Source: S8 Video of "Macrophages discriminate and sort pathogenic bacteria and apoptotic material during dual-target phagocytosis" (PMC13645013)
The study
The authors give cultured macrophages preformed clusters of Pseudomonas aeruginosa on apoptotic cells (PA–AC clusters) and use fixed and live confocal imaging to study how one phagocyte deals with two kinds of target at once. Clusters are made by incubating bacteria with UV-induced apoptotic J774 mouse macrophage-line cells for 1 h, at 15 bacteria per apoptotic cell.

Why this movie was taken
To follow the encounter in real time. It shows live RAW 264.7 mouse macrophages transiently transfected with a plasma membrane marker, incubated with PA–AC clusters at a 1:5 ratio. Gray: PM-GFP, macrophage plasma membrane. Green: Cell Trace-labelled apoptotic cells. Red: mCherry-P. aeruginosa. Single panel; spinning-disk confocal, 40x oil objective, 37 °C. The printed clock runs from 00:00 to 25:23 min over 102 frames, about 15 s apart on average. No scale bar is visible in the frames supplied. Yellow arrows in the first frame are annotations, not signal; the caption does not explain them.

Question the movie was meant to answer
How does the macrophage membrane behave around a PA–AC cluster over time, and what happens to the bacteria and the apoptotic material?

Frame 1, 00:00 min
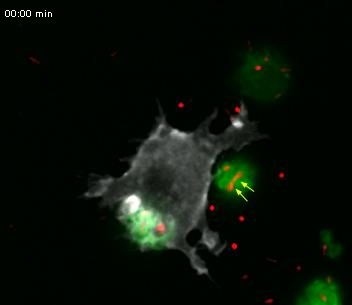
A RAW 264.7 macrophage is meeting two kinds of prey at once, P. aeruginosa and the apoptotic J774 material the bacteria are attached to. Macrophages normally recognise dying cells through exposed phosphatidylserine and bacteria through other surface receptors. Either can trigger actin-driven membrane extension, cup closure and delivery to a phagosome that matures by fusing with lysosomes. The experiment asks whether membrane takes in a cluster whole, or whether bacteria and apoptotic material part ways. PM-GFP reports membrane only in transfected cells, so unlabelled macrophages could be present unseen.

The macrophage is well spread, with filopodia and broader ruffled protrusions reaching out on several sides and a dim central zone that is probably the nucleus. Against one flank lies a cluster whose CellTrace-labelled body carries several mCherry bacteria, including the rod-like signal at the arrows; no PM-GFP cup surrounds it yet, so it is apposed but not visibly engulfed. On the opposite side, apoptotic material and bacteria are already interwoven with intense PM-GFP, suggesting an engagement that began before filming, although one optical plane cannot show whether this cargo is sealed inside. Near the tip of one protrusion, PM-GFP is concentrated beside bacteria, possibly a local ruffle or early cup. Other bacteria and clusters remain free nearby.

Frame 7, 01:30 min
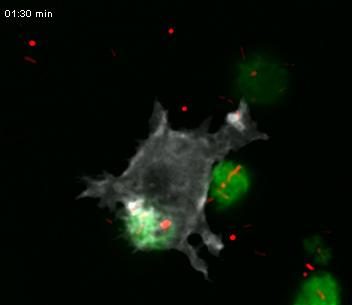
The macrophage is capturing a bacterium at its protrusion tip before it has visibly wrapped the flank cluster. Within about 30 s, the compact PM-GFP patch opened into a forked, cup-like fold beside the bacteria. It then condensed, and one bacterium now overlaps it while thin rods remain outside. This strengthens the early-cup reading; fast actin-driven extension around a small target is the likely mechanism, though one plane cannot show that the cup has sealed.

The flank cluster has settled closer against the macrophage, its bacteria reoriented and still associated with the apoptotic body. It probably rolled or tilted, since its larger profile and newly visible rods could reflect a different optical section. PM-GFP brightens where another bacterium touches the neighbouring membrane, but no cup encloses the body. Contact alone has not triggered visible engulfment here.

On the opposite side, the rounded PM-GFP fold has become smaller and more irregular, consistent with a remodelling ruffle, while its mixed cargo stays in place.

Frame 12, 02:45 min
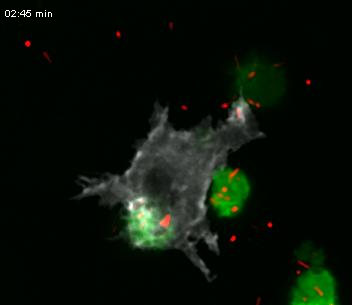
The macrophage is enclosing the bacterium at its protrusion tip more closely, while the apoptotic body on its flank remains unwrapped. The compact PM-GFP patch has spread into a brighter margin around most of the rod, which stays in place, so membrane has probably advanced along a tethered bacterium; closure remains unproven. The tip now reaches the dim apoptotic body beyond it with a fine filopodium, and several bacteria lie at that contact.

The flank body shows more bacteria, probably because it keeps tilting through the focal plane. A rod that bridged to the macrophage around 02:00 now sits at the body's edge, and the nearby PM-GFP has not grown into a cup. Touch by bacterium and body together is still not enough for visible engulfment.

Beside the older mixed cargo, the membrane fold has opened into a small ring with faint mCherry inside, possibly a new cup. Weak CellTrace signal also appears over the macrophage's upper margin from about 02:30, either a fragment entering focus or internal cargo.

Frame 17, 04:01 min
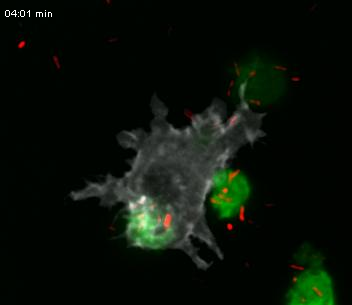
The macrophage is drawing in its tip bacterium while spreading new membrane toward other prey. From about 03:30 the rod shifts slightly toward the cell body and its bright PM-GFP margin fades. This fits a cup closing and being pulled inward, although a retracting ruffle carrying a surface-bound rod would look similar. The filopodium beyond it lengthens and thickens along the dim apoptotic body, so that contact is strengthening.

Over the same period, thin ruffles spread from the upper margin, probably driven by branched actin. One rises around the weak CellTrace patch, with faint mCherry streaks beside it, and a previously free bacterium now touches its edge.

At the flank body, faint PM-GFP now overlaps the upper edge facing the macrophage, the first hint of membrane advancing onto it, but most of the body remains bare.

In the older cargo, the mCherry wedge separates into distinct rods, showing it was several bacteria. The nearby ring has broken into irregular patches, weakening the new-cup reading.

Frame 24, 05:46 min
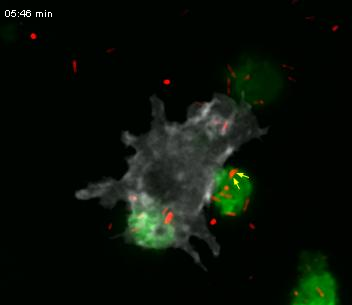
The macrophage is carrying its captured bacterium inward while its membrane stays stalled at the apoptotic body. The rod moves from the protrusion toward the cell body and now lies beside fainter mCherry within folded PM-GFP. This supports uptake over a tethered rod on a retracting ruffle, though sealing is still unproven. Around it, the patchy ruffles merge by about 05:00 into a curved sheet, which then thickens and folds, probably through continued branched-actin assembly.

Along the flank, PM-GFP strengthens at the contact and just above it, but the outer surface of the body stays bare: the macrophage is adhering or building a shallow cup base, without wrapping. The arrowed bacteria remain on the body, reoriented, and rods from below now lie along its lower edge, so the cluster may still be gaining bacteria.

The filopodium on the dim body has shortened and faded, so my reading of a strengthening contact does not hold. Bright PM-GFP folds beside the older cargo also subside, consistent with ruffling winding down there.

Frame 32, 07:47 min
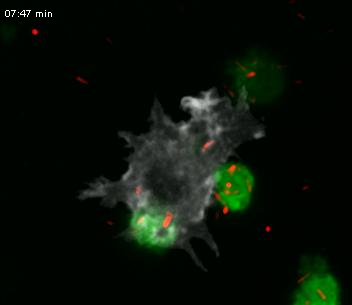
The macrophage has probably internalised its tip bacterium. The rod moves steadily toward the cell interior, leaves the bright folds by about 07:00, and now lies in dim PM-GFP near the weak CellTrace patch, while the ruffle stays at the margin. That separation favours a phagosome moving inward over a rod riding on a retracting ruffle, though one plane cannot rule out surface transport. The faint PM-GFP around it could mean a thin phagosome membrane or early loss of plasma-membrane components.

A second bacterium moves inward from the older cargo. At 05:46 it lay in a bright PM-GFP fold beside that material; it dims, and from about 06:47 it sits beside the nucleus and holds its place there. It is another candidate for internalised cargo, with the same caution about one plane. The large rod still in the older cargo swings back and forth, so it is not tightly held by membrane.

The ruffle itself curls into a deep hook by 06:32, then collapses into a thick fold by 07:32. A free bacterium hovers at its mouth without visible capture, so this extension is probably exploratory. At the flank body, the PM-GFP band above the contact fades and no cup advances, while bacteria below move onto its lower edge. A protrusion again reaches the dim body.

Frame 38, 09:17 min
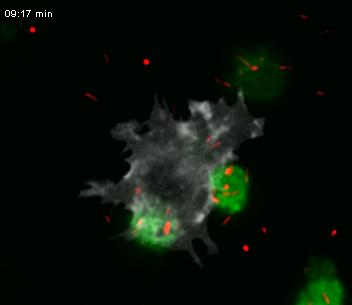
The macrophage is pulling the flank cluster closer, with its bacteria still attached, but has not wrapped it. The apoptotic body holds nearly still until about 09:02, then shifts toward the cell by 09:17, pressing the rod at the contact between body and membrane. A small PM-GFP ruffle now rises at the contact's upper corner, and membrane stays bright just below the lower one. Retraction of adherent membrane probably provides the pull, perhaps with a shallow cup starting; passive rolling could look similar. The bacterium at the body's lower edge is gone by 08:02, so the gain I noted there was transient.

The supposed single rod taken in from the tip resolves into two dimmer rods by 08:32, probably two bacteria that overlapped. They have stopped moving inward and lie beside PM-GFP folds again, so internalisation is less certain than I said; the dimming may be only a focus shift.

The upper ruffle keeps shrinking while a new lobe spreads on the margin away from the flank cluster, consistent with continued exploratory ruffling.

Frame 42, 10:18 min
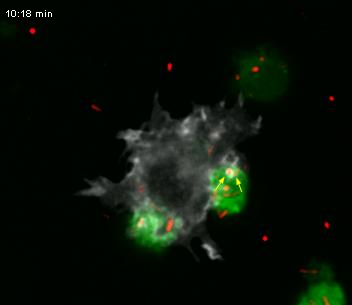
The macrophage is now sending membrane onto two bacteria at the upper edge of the apoptotic body, instead of wrapping the whole body. They are the pair arrowed since the start: their thick shared profile keeps its place until 09:48 and resolves into two rods by 10:03. From the small ruffle at the upper corner, PM-GFP reaches them by 09:48; by 10:18 it forms a bright collar around the uppermost rod and extends to its fainter neighbour, while the rest of the body remains largely bare. This looks like a small phagocytic cup, probably actin-driven and guided by local bacterial receptors. One plane cannot say whether the rods lie on the body or partly inside it; the study describes bacteria in such clusters, filmed without macrophages, as enclosed within the apoptotic cells, so the membrane may be pushing into the body to reach them. A ruffle merely folding over the rod remains possible, and the cup need not be sealed. Several structures change sharply at 10:03, suggesting a focus shift that may exaggerate the collar, although the overlap began before it.

Just above, the ruffle opens into a small loop, probably a fold or nascent macropinosome. PM-GFP also becomes speckled along the body's contact edge, where the adjacent rod dims. The two tip-derived rods keep changing position and visibility, so their internalisation stays unresolved.

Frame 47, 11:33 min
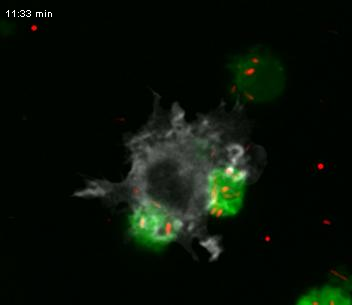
The macrophage is tightening membrane around the uppermost bacterium of the arrowed pair, still without wrapping the apoptotic body as a whole. The PM-GFP collar condenses into a compact bright cap by 10:48, and the mCherry rod stays inside it through 11:33. Its persistence makes a phagocytic cup more likely than a passing fold, though sealing is unproven and the rod has not moved inward. From about 11:03 PM-GFP also curves beneath the fainter neighbouring rod, so membrane may be advancing from one bacterium to the next.

The apoptotic body continues to move slowly toward the macrophage, which fits traction through the contact. It looks squarer from about 10:18 to 10:33, but the focal plane moves at the same time, probably away from the coverslip, so a different section explains the shape at least as well as deformation. The rod on its lower edge shifts to the contact corner, where two rods are distinct by 11:18.

Above the cup, the small loop enlarges into a ring, then reopens into a hook, so it had not sealed as a macropinosome. Beside it, a faint, smooth-edged lobe swells outward by 11:33: a bleb or a thin new pseudopod. The spread margin elsewhere thins out, which the higher plane probably explains without any real retraction.

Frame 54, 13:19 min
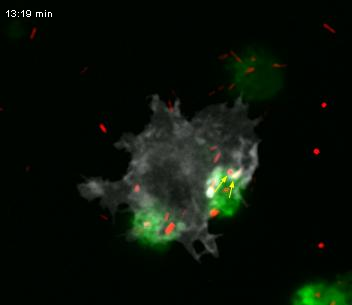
The macrophage is extending its membrane bacterium by bacterium across the apoptotic body, and a second front now opens along their contact. PM-GFP around the uppermost bacterium resolves into a thin rim enclosing mCherry by 12:03 and persists, strengthening the cup reading; its neighbour has an elongated PM-GFP sleeve by 12:03, which becomes sharper at 12:49. Both stay at the body's upper edge, so neither sealing nor inward transport is shown. Between 12:03 and 12:34, membrane thickens around rods at the contact edge, probably through local actin assembly. The body is still being drawn in, by now about a fifth of its width since 09:02, so the macrophage seems to grip it while working on its bacteria.

The smooth lobe turns angular, then wrinkles into bright folds by 12:34 and borders the body's upper outer corner, either a ruffling pseudopod or a bleb regaining its actin cortex. By 13:04 a thin PM-GFP strand runs from these folds onto the body's outer face, the first membrane seen there; otherwise the lower and outer body remains largely bare.

A focus jump at 12:49, probably toward the coverslip, exaggerates the cell's spreading and bacterial numbers, removes the hook, which had closed into a ring again by 12:18, and takes away the body's square outline. The two tip-derived rods still pivot and could lie inside or beneath the cell.

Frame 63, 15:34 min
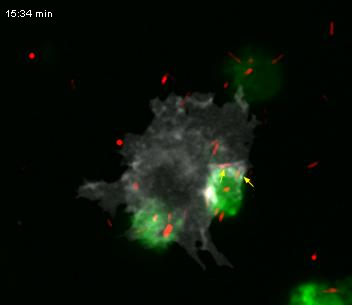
The macrophage is joining its separate bacterial contacts into a membrane cap over the near and upper parts of the apoptotic body. Between 13:34 and 14:34 the two bright PM-GFP collars lose their separate outlines as membrane spreads between them and along the contact, probably as neighbouring actin-driven cups merge. The uppermost bacterium, previously compact because it was seen nearly end-on, tips to lie lengthwise. From 14:49 to 15:34 the two rods draw apart, one lying within a thin, taut PM-GFP band on the macrophage side and the other at the upper outer corner. Membrane traction may be peeling the first rod off, but it still borders the body, so neither detachment nor uptake is shown.

Partial advance over the body weakens my strict bacterium-by-bacterium account. The thin strand on the outer face bends into a small hook by 14:19 and shortens to a spot by 14:49, so this probing did not grow into a wrap, and the lower and outer surface remains mostly bare. The folded lobe beside it also subsides by 14:34. Elsewhere, a rounded ruffle rises and collapses at the upper margin, while a protrusion re-extends onto the dim body.

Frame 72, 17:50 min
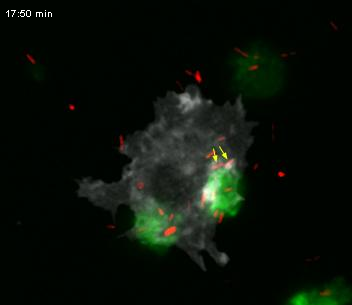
The macrophage is now separating bacteria from the apoptotic body, drawing both arrowed rods to its own side while the body stays at the flank. The first rod moves off the body's upper edge by 16:05, with PM-GFP around it. The second lifts from the outer corner, turns nearly end-on by 16:35, then swings toward the macrophage; by 17:35 the two lie side by side in bright PM-GFP just above the body. This strengthens my peeling reading: small cups probably grip each rod, and actin-driven retraction overcomes its attachment to the body. Neither rod has moved deep into the cell, so sealing is unproven.

The body itself remains held at its contact edge and mostly unwrapped. PM-GFP at that contact thickens until about 16:50 and has begun to fade by 17:50, with no focus jump to account for it, so the membrane there is probably being remodelled. A small PM-GFP spike stands on the outer face from about 16:20. One tip-derived rod now lies close above the two drawn-off rods.

At the upper margin, a ruffle folds into a cup around a rod by 16:05 and rounds into a ring by 16:35, but collapses as rods appear outside it, probably a failed capture.

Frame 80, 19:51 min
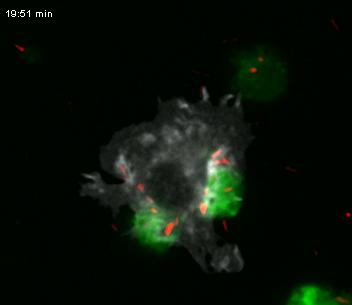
The macrophage is capturing a free bacterium at its far margin while still holding the apoptotic body at its flank. The rod touches the edge at 17:50; by 18:35 a small PM-GFP lobe surrounds it, and by 19:06 a thin membrane sheet extends beyond it. By 19:36 the rod has tipped inward beside a bright fold as the lamella keeps spreading, probably by branched-actin assembly. This could be a closing cup or a ruffle carrying the rod over the surface, so uptake is likely but unproven.

The two peeled rods stay on the macrophage side but pivot from end-to-end into a V, so they are not tightly wrapped all round. A third rod, possibly from the tip-derived pair, joins them, and PM-GFP thickens beside the group and the body's upper corner. This supports separation, without showing sealed phagosomes. Rods also gather at the lower contact, yet the body's outer surface remains largely bare.

The lower protrusion broadens into a ruffled fan as the upper ruffle collapses.

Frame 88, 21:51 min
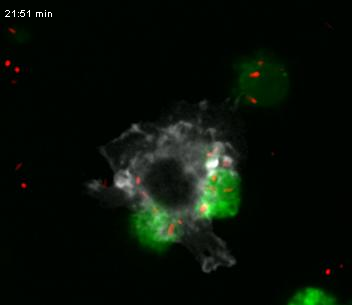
The macrophage appears to be gathering bacteria into separate membrane compartments, while the apoptotic body stays at its flank largely unwrapped. At the far margin, the PM-GFP fold shortens and gathers around its rod, carrying it toward the cell body by 20:51. The rod's mCherry weakens inside the fold through 21:21 and is nearly gone by 21:36, when a bright, rounded PM-GFP structure occupies that site. This fits a cup closing into a phagosome; a curled ruffle is possible, and the rod may simply lie out of plane, because focus shifts from about 21:21, probably upward. The bacterium just inward, beside the nucleus, is not this rod: it has kept that place since about 06:47.

Above the flank body, the shared membrane cap resolves into separate profiles: a compact bright patch, in which one peeled rod's signal fades, and an outer ring containing the other. This fits individual cups around the peeled bacteria and revises my looser-wrapping reading, although the same focus change could expose the outlines and sealing remains unproven. The third rod stays just above them. Other rods are still on the body or at its contact edge, so separation is incomplete.

Elsewhere, ruffles meet free bacteria at the upper margin and lower protrusion without retaining them.

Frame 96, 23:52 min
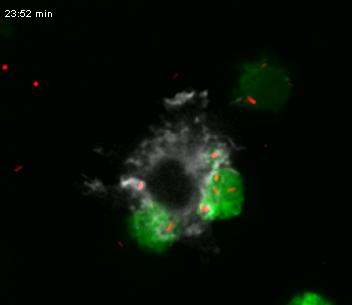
The macrophage's two peeled bacteria pass out of view, so their fate stays open while the apoptotic body remains at its flank. One had already faded within the bright patch; the ring holding the other breaks up by 22:37 and its mCherry is lost with it. Focus is still drifting, probably upward, so both could lie below the plane, sealed or not. The rod that remains above the body is the third one that joined them, probably tip-derived. It sits among speckled PM-GFP and weak CellTrace signal, joined to the body by a membrane-rich bridge. That CellTrace signal rises as the plane drifts between 21:36 and 22:52, and a weak CellTrace patch already lay within one or two bacterial lengths of this site from 02:30 to 12:34. It is therefore probably older cargo or part of the body at this height; nibbling of fresh fragments is possible but not shown. A thin PM-GFP arc also borders the body's upper outer edge from 22:52, so limited wrapping may be starting; several rods remain on the body.

At the far margin, the rounded fold condenses, then elongates inward until PM-GFP rims the rod beside the nucleus by 23:37. That rod is the long-resident one, not the recently gathered bacterium, which is no longer visible. The rim therefore does not show uptake of the new rod; membrane may be reaching an existing phagosome.

At the upper margin, a ruffle curves into an empty cup by 22:52, then crumples, consistent with exploratory ruffling.

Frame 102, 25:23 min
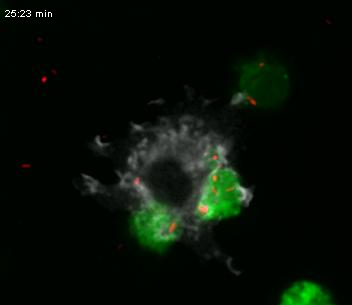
The macrophage is now spreading membrane onto the outer face of the flank apoptotic body, where earlier only a fine strand and a small spike had reached. A thin PM-GFP arc appears there by 24:37, lifts into a hook by 24:52 and thickens into a ruffled patch by 25:23, the most membrane seen on that face so far. Actin-driven membrane probably crept around the body above or below this plane, and a brief focus wobble at about 25:08 may exaggerate it. Wrapping is more plausible than before, but the lower edge remains mostly uncovered and a passing ruffle would look similar.

The third rod stays beside the body among CellTrace specks and PM-GFP, and the two peeled rods have not reappeared. At the far margin, the bright fold breaks up while the resident rod keeps its place beside the nucleus. A weak mCherry signal inside the broken fold at 25:08, when the plane dips, could be the bacterium gathered there earlier, so its uptake remains possible but unproven.

The filopodium at the dim body swells into a club beside its attached bacterium, perhaps starting another bacterium-directed cup. At the end, several bacteria remain on the flank body: separation is partial, and neither complete engulfment nor digestion has been shown.

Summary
The macrophage explores with ruffles and protrusions, probably driven by branched actin, and builds small membrane cups where prey holds it. PM-GFP first gathered around bacteria at a protrusion tip (01:30–05:46), whose uptake stayed unresolved. Another bacterium left a membrane fold beside the older mixed cargo after 05:46 and sat beside the nucleus from about 06:47 to the end, probably internalised. The flank apoptotic body, touched throughout, gained only contact-edge membrane until it was drawn closer from about 09:02. From 09:48 PM-GFP collared one of the two bacteria arrowed since the start, then sleeved its neighbour (by 12:03). By 15:34 these contacts had merged into a partial cap. Between 16:05 and 17:35 the macrophage drew both rods off the body to its own side, probably by cup grip and membrane retraction. Both later passed out of view (after 21:21 and 22:22) as focus drifted. A free bacterium gathered inward at the far margin (17:50–21:21) was also lost from view. Fine membrane strands touched the body's outer face from 13:04, and a larger patch reached it at 24:37–25:23. The body remained at the flank, and the older mixed cargo persisted opposite.

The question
The movie answers the question partly. Macrophage membrane did not visibly take in the flank cluster whole. It concentrated on individual bacteria (09:48–12:49), spread into a partial cap (13:34–15:34), and accompanied two rods as they moved off the body (16:05–17:35; the arrows at 17:50 mark them beside it). Bacteria and apoptotic material can therefore be physically separated before the body is engulfed. The study's other recordings fit this: bacteria stay within clusters filmed without macrophages for 19 min, and in an F-actin movie actin gathers around a bacterium in an apoptotic body, then a bacterium appears inside the macrophage while the body stays outside. Here separation is incomplete, since rods remain on the body at 25:23. Late membrane on the outer face leaves later engulfment possible. One optical plane, focus shifts and one clearly followed cluster leave phagosome sealing, final fate and generality unresolved.

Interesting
1. CellTrace specks surround a rod above the body from about 22:37. This rod is the third one that joined the peeled pair, and the signal rose as focus drifted near a site that already held weak CellTrace. Nibbling of fragments, as in trogocytosis, is possible, but older cargo is the simpler reading. Confidence is low. Fast z-stacks with a membrane label on the apoptotic cells would show whether pieces tear away, and an outside-only dye whether they are internal.

2. The macrophage draws the apoptotic body toward itself by about a quarter of its width between 09:02 and 13:34, while cups form on its bacteria, suggesting that traction on the body accompanies peeling. Confidence is moderate; the body's squarer outline in this period appears and goes with focus changes, so it is weak evidence for deformation. F-actin imaging with traction probes, plus acute Arp2/3 or myosin II inhibition, would test whether force peels bacteria off.

3. In the older cargo, a large rod keeps swinging beside PM-GFP-bordered gaps. It may sit in a spacious or still-open compartment, or be motile outside the cell. Confidence is low. A pulse of membrane-impermeant dye, lysosome markers and a non-motile P. aeruginosa mutant would distinguish these.

